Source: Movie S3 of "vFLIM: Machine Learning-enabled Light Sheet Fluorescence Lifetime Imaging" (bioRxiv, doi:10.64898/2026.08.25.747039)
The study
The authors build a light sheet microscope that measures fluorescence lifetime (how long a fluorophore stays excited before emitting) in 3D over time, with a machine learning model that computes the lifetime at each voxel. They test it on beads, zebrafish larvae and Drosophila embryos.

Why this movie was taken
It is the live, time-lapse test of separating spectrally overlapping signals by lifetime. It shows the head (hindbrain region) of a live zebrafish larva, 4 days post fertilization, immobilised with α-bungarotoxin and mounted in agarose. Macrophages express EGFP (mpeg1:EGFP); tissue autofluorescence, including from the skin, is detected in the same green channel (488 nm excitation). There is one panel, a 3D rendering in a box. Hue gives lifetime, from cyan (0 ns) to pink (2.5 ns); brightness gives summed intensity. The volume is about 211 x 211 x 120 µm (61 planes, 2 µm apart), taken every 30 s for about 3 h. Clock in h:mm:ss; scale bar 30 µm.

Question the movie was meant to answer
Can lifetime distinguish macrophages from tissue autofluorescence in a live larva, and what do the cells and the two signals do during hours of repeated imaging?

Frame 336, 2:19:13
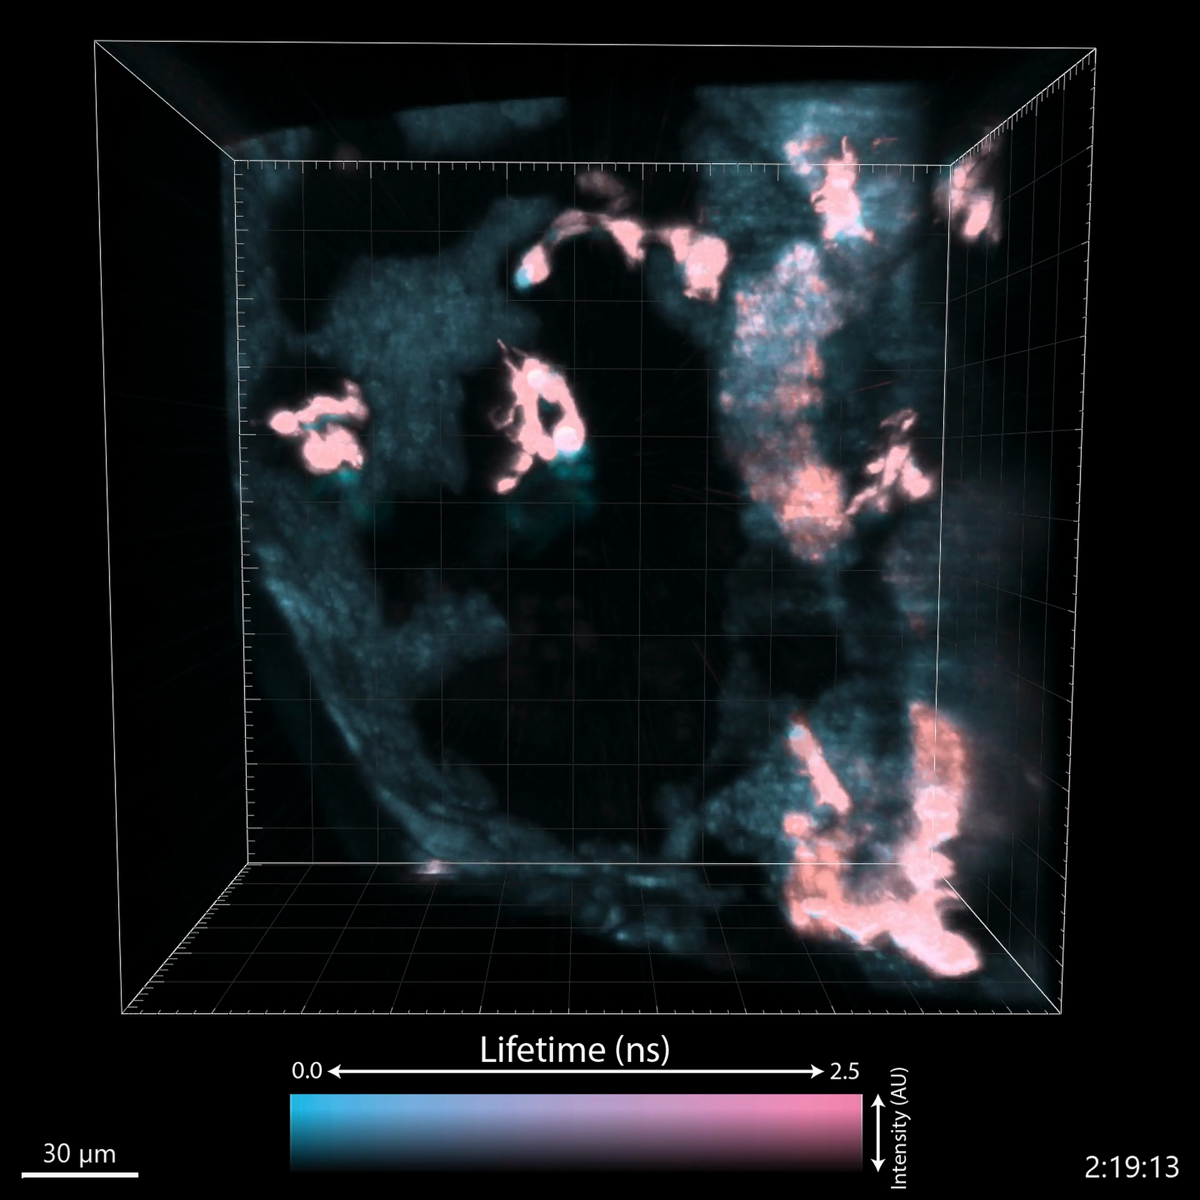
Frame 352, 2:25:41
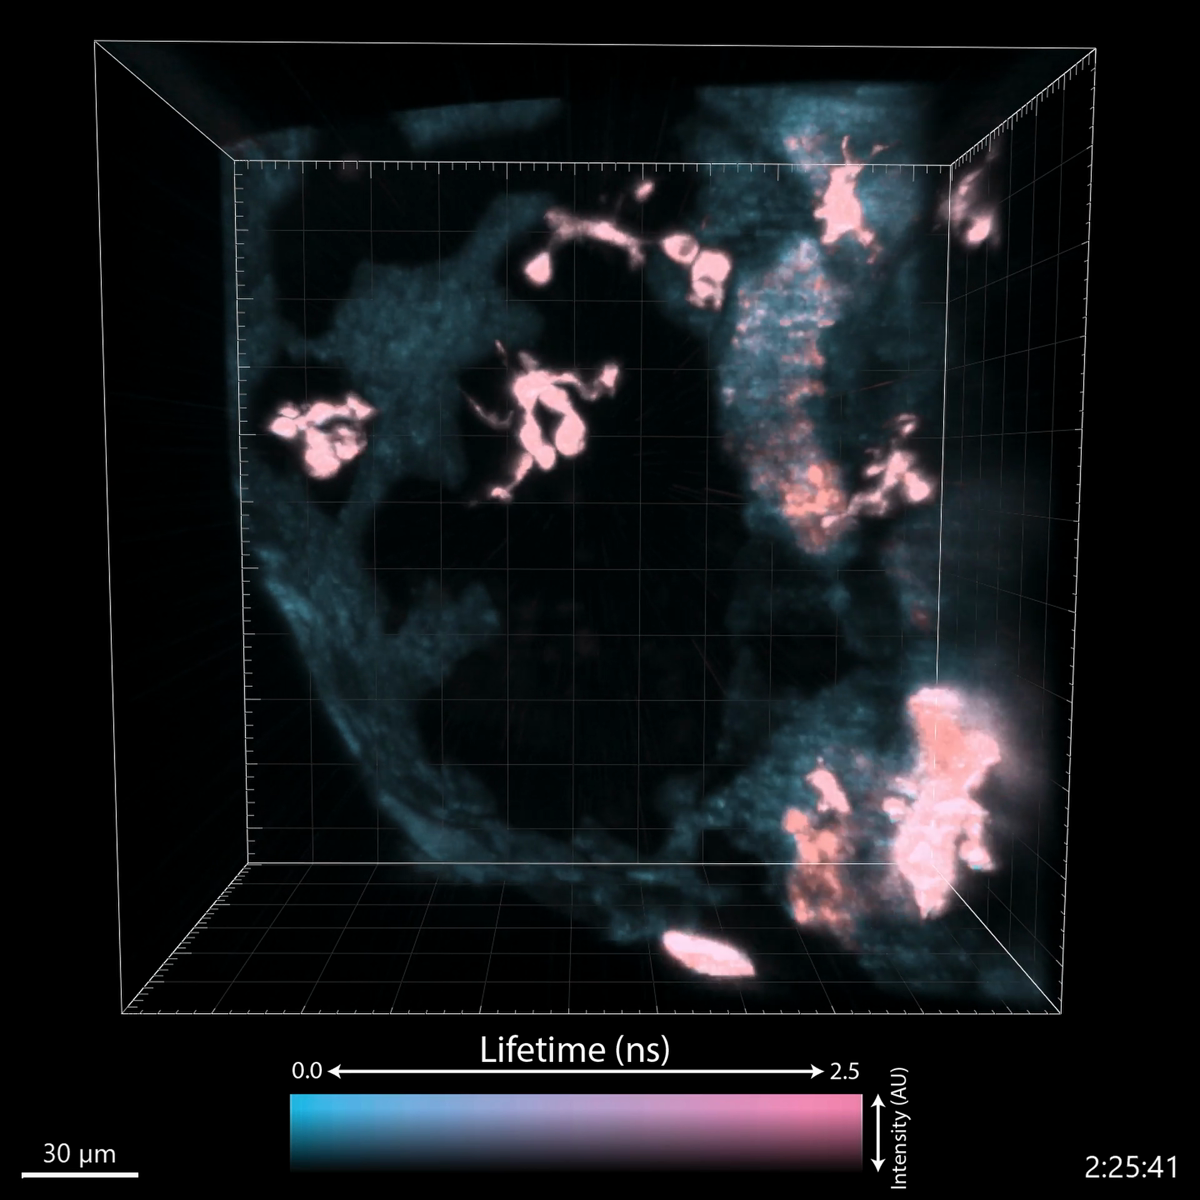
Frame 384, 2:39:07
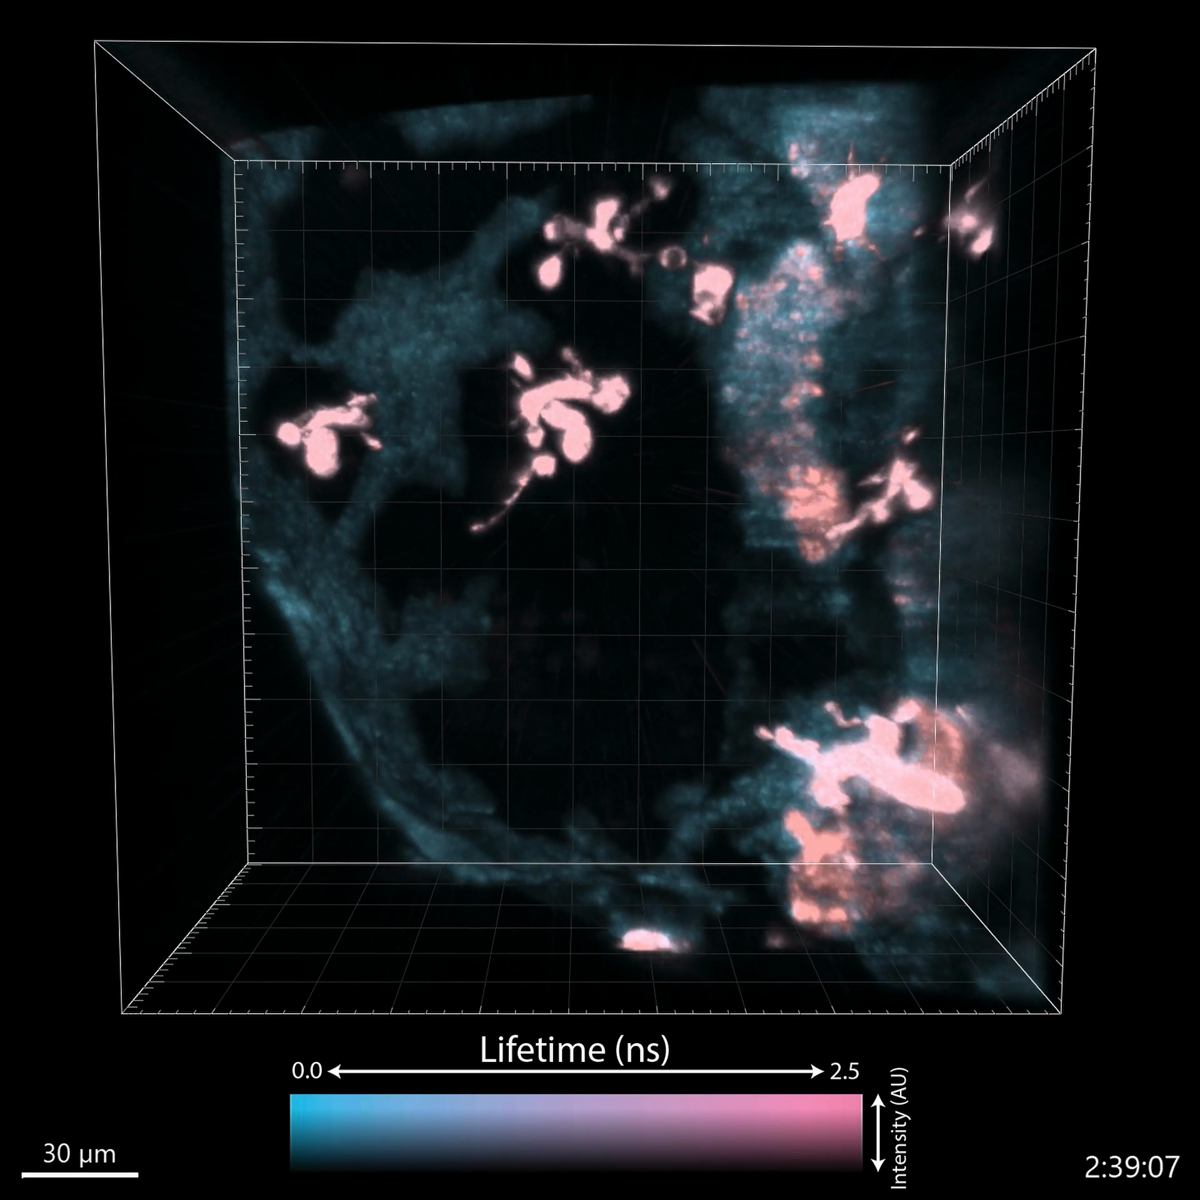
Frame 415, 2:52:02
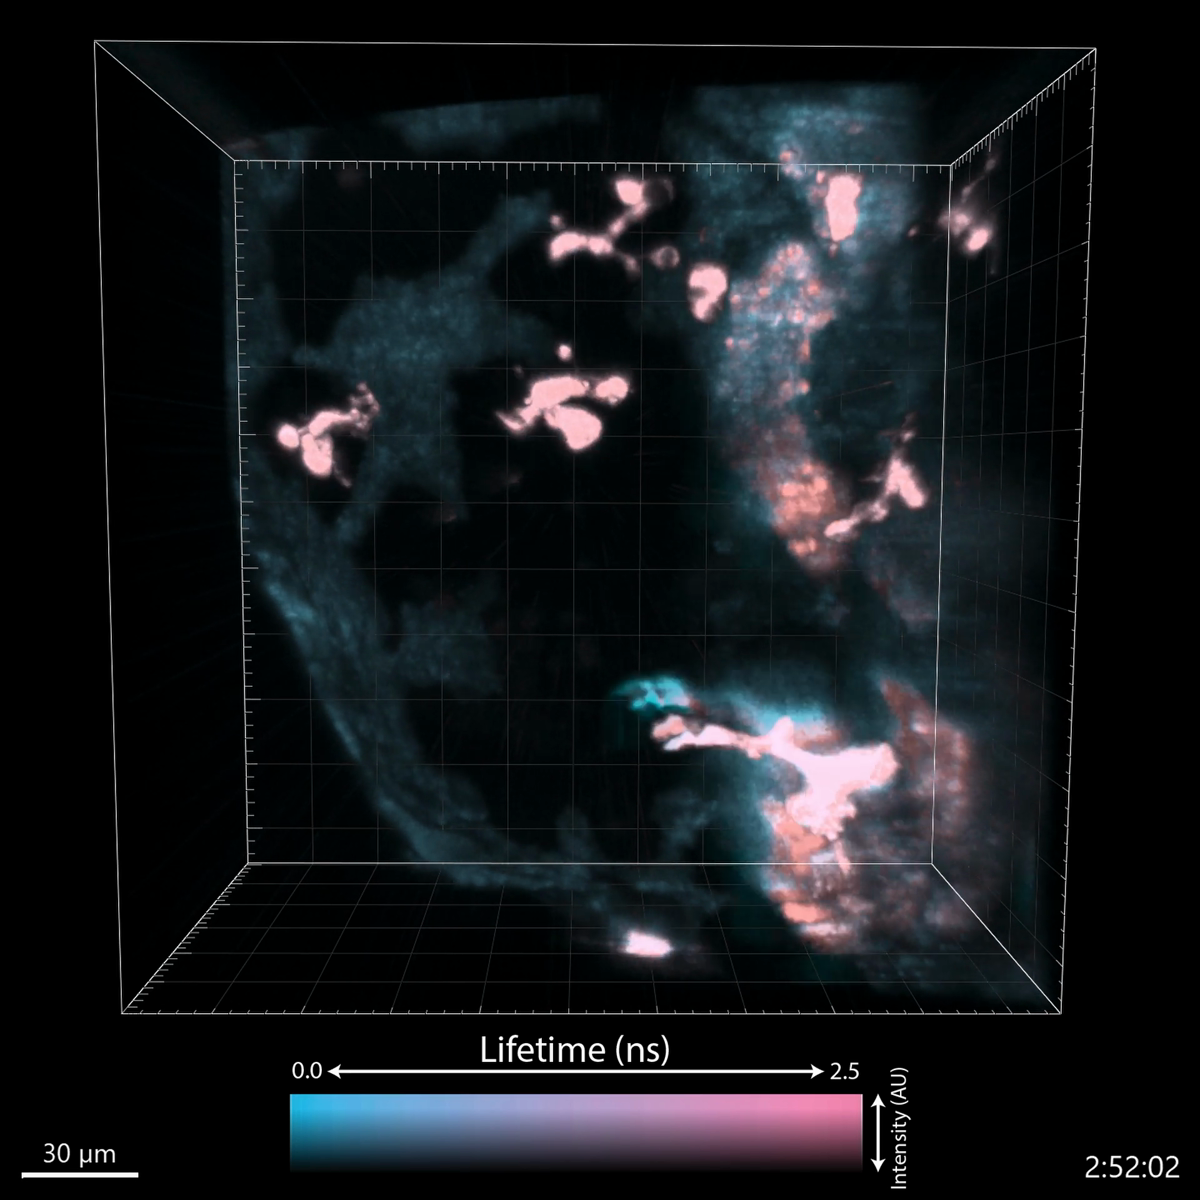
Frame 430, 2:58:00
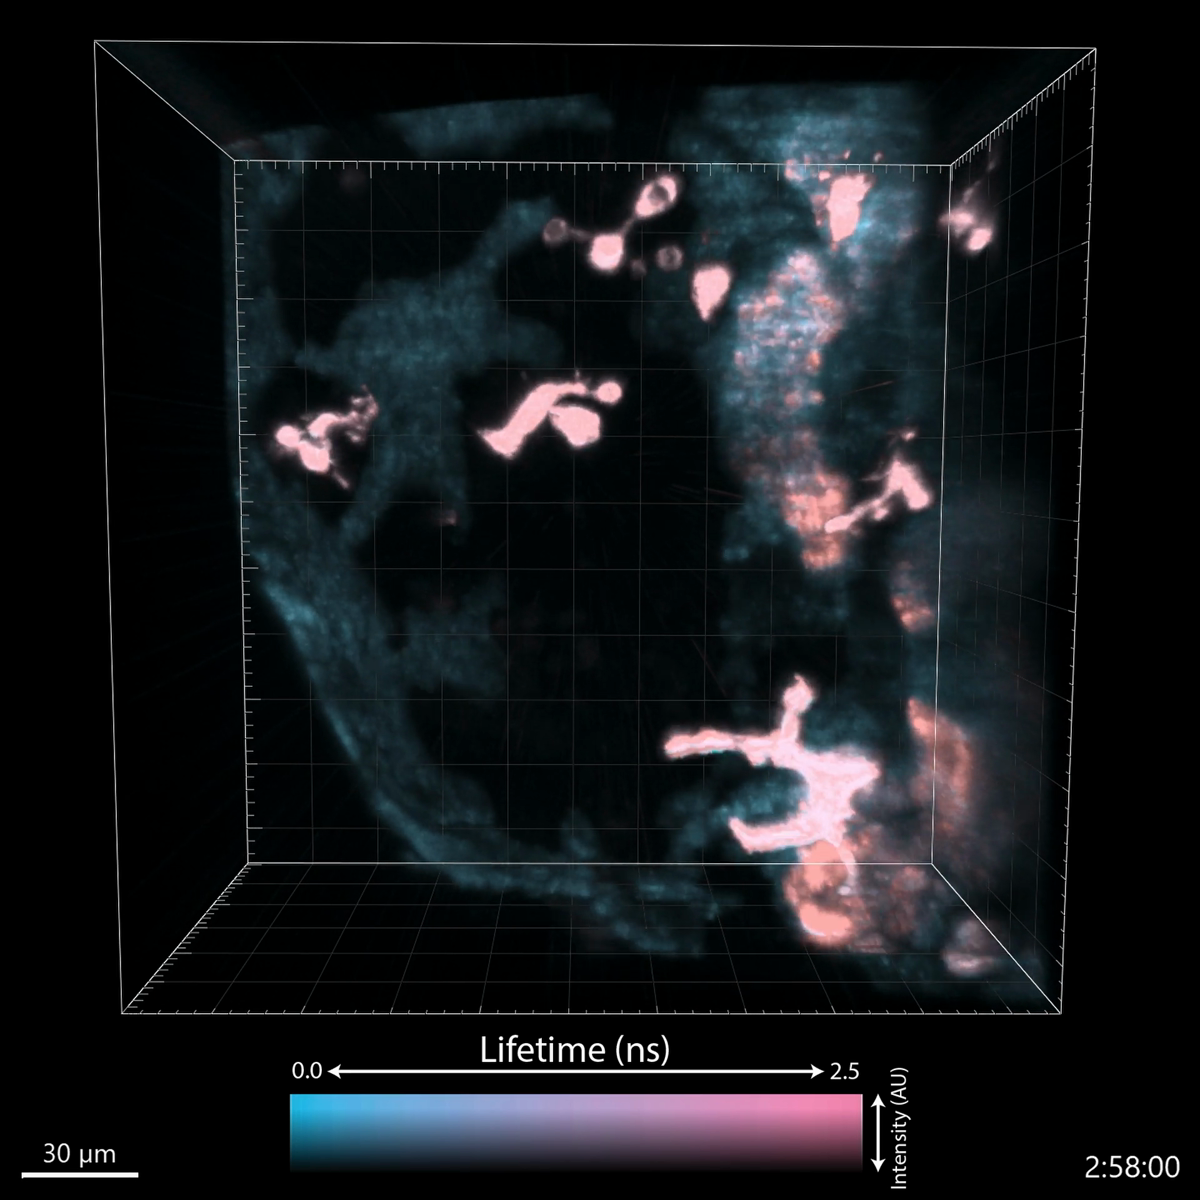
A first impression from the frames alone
A cell-cell contact site becomes a thin-walled EGFP shell that outlasts the contact. Seen: the tethered cell's branch and the blocky cell are joined at frames 331-344. By frame 352 a round lobe sits at the junction. From frame 368 it is a thin ring about 6 µm wide with a dark centre, on a thin strand, and it stays in place to frame 430 while both cells reshape. Established: cytosolic EGFP excluded from a large vacuole, phagosome or macropinosome gives a rim with a dark lumen, and macrophages can shed vesicles on retraction fibres, although classical migrasomes are smaller. Inference: the contact may have left behind an inflated, vacuole-filled piece of cytoplasm, or one cell may be holding unlabelled cargo. A contact that breaks and leaves a hollow shell is not explained by the background.

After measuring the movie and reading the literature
Macrophage branch tip becomes a hollow ball
In one live zebrafish larva a macrophage's branch tip thinned to a ball about 7 micrometres wide with a dark centre that lost its visible link to both neighbouring macrophages, but a similar ball had formed earlier on one of these cells with no other cell seen touching it, so contact is probably not what makes them.

The decisive tests, raw z-planes and labels for cargo, membrane and cell identity, cannot be run on this rendering. What follows is about shape and brightness in projection, in one fish.

Late in the movie a branch of one macrophage reaches a compact, blocky macrophage. The first reader proposed that their contact site becomes a hollow shell that outlasts the contact. The shell is there; the role given to contact is weak.

A dark round spot sits inside the branch tip at frame 333, about a minute after touching, and clearly by 338-348, so the lumen precedes separation. The gap to the blocky cell opens around 356-368, and by 392-412 the strand to the branched cell is near background. The ring's peak diameter changes from 5.7 to 4.9 µm while its signal falls about 60% by frame 379. It drifts about 5.5 µm towards the branched cell. This fits cytoplasm withdrawing from around a body of nearly fixed size. It is not proof: the signal rises again from 0.24 to 0.43 after frame 400, and a stub of the branch comes close again at 418-429, so full severing is not established.

The best control is in the same movie. At frames 144-181 the blocky cell, with no other labelled cell seen touching it, makes a lobe that becomes a ring on a strand and then loses the strand. That ring is visible to about frame 193; by automatic fitting it is within tissue noise from 182. I counted seven hollow tips on three cells by eye. Two of seven lost their visible link; others stayed attached or were reabsorbed, and one is ambiguous. Hollow tips therefore recur in these cells, and stranding is the less common outcome. Movie S4 shows one short-lived loop only.

I infer a phagosome with unlabelled cargo, or a vacuole, left at the tip. An open or aborted phagocytic cup is the main rival, and light damage is untested.

The passages, Figures 3f, 4, S6 and S7, captions and Table S1 that I examined do not report it. Figure 3f ends at 75 minutes; its 61-minute inset clips the blocky cell. The nearest paper opened shows phagosomes at microglial branch tips, aborted cups, and transport of closed phagosomes to the cell body. What remains new is only the outcome, in two events.

This is a new case of a known kind, of modest interest. Raw planes at frames 144-200 and 333-430 would settle the geometry first.

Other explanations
(a) Contact causes the shell (first reader): 0.08. For: the lumen in A appears within ~1 min of touching (331-333). Against: B formed with no other labelled cell seen touching it, n = 1 clear counter-example; contact was not scored for the other tips, and depth contacts cannot be excluded.
(b) Open or aborted phagocytic cup around an unlabelled object: 0.20. For: near-constant size, incomplete rim in many frames, hollow tips that open or are reabsorbed in the same movie, the transient loop in S4, and aborted cups known in microglia. Against: A is a near-complete ring ~30 min after the gap opened.
(c) Migrasome-like or blebbing fragment: 0.07. For: tip on a strand. Against: begins as a thick lobe already containing the lumen, and shrinks.
(d) Curled process, crossing filaments or rendering artefact: 0.10. Against: round through motion glitches for ~30 min. Not excluded without z-planes.
(e) Light damage with vacuolation: could underlie the best explanation; untested. Hollow tips occur at about 1 h and about 2.5 h.

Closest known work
NEAREST: PMC9674339 (opened in passages): zebrafish mpeg1 microglia form phagosomes at tips of ~20 µm branches; ~60% of attempts close, ~40% abort; closed phagosomes are transported to the soma. Same: round body at a branch tip, recognised with macrophage label only. Differs, and what is left as new: in 2 events here the hollow tip stays out while its visible link disappears, in head macrophages of unknown subtype without cargo label.
PMC4553390 (opened in passages): zebrafish spinal microglia, bulbous protrusions with a ~10 µm phagosome-like structure in Imaris rendering; no stranding in passages read.
PMC7262594 (opened in passages): Drosophila filopodial phagocytosis draws debris back; opposite outcome.
PMC12516128 and PMC10110399 (opened in passages): zebrafish Langerhans cells engulf debris; no abandoned shells in passages read.
PMC9023195 and PMC7617726 (not opened, abstracts): migrasomes on retraction fibres; here a lobe already holding a lumen, which shrinks.

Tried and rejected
Closed-hole fill of the lumen failed on a visible ring. The first tracker was seeded wrongly and discarded. My own earlier claim that ring B persists as a ghost to frame 240 was withdrawn after the null fit and red-channel check. Contact as a required cause is disfavoured by ring B. A stationary shell was rejected. Movie S4 close-ups gave one transient loop. Searches for shed macrophage fragments gave no match.

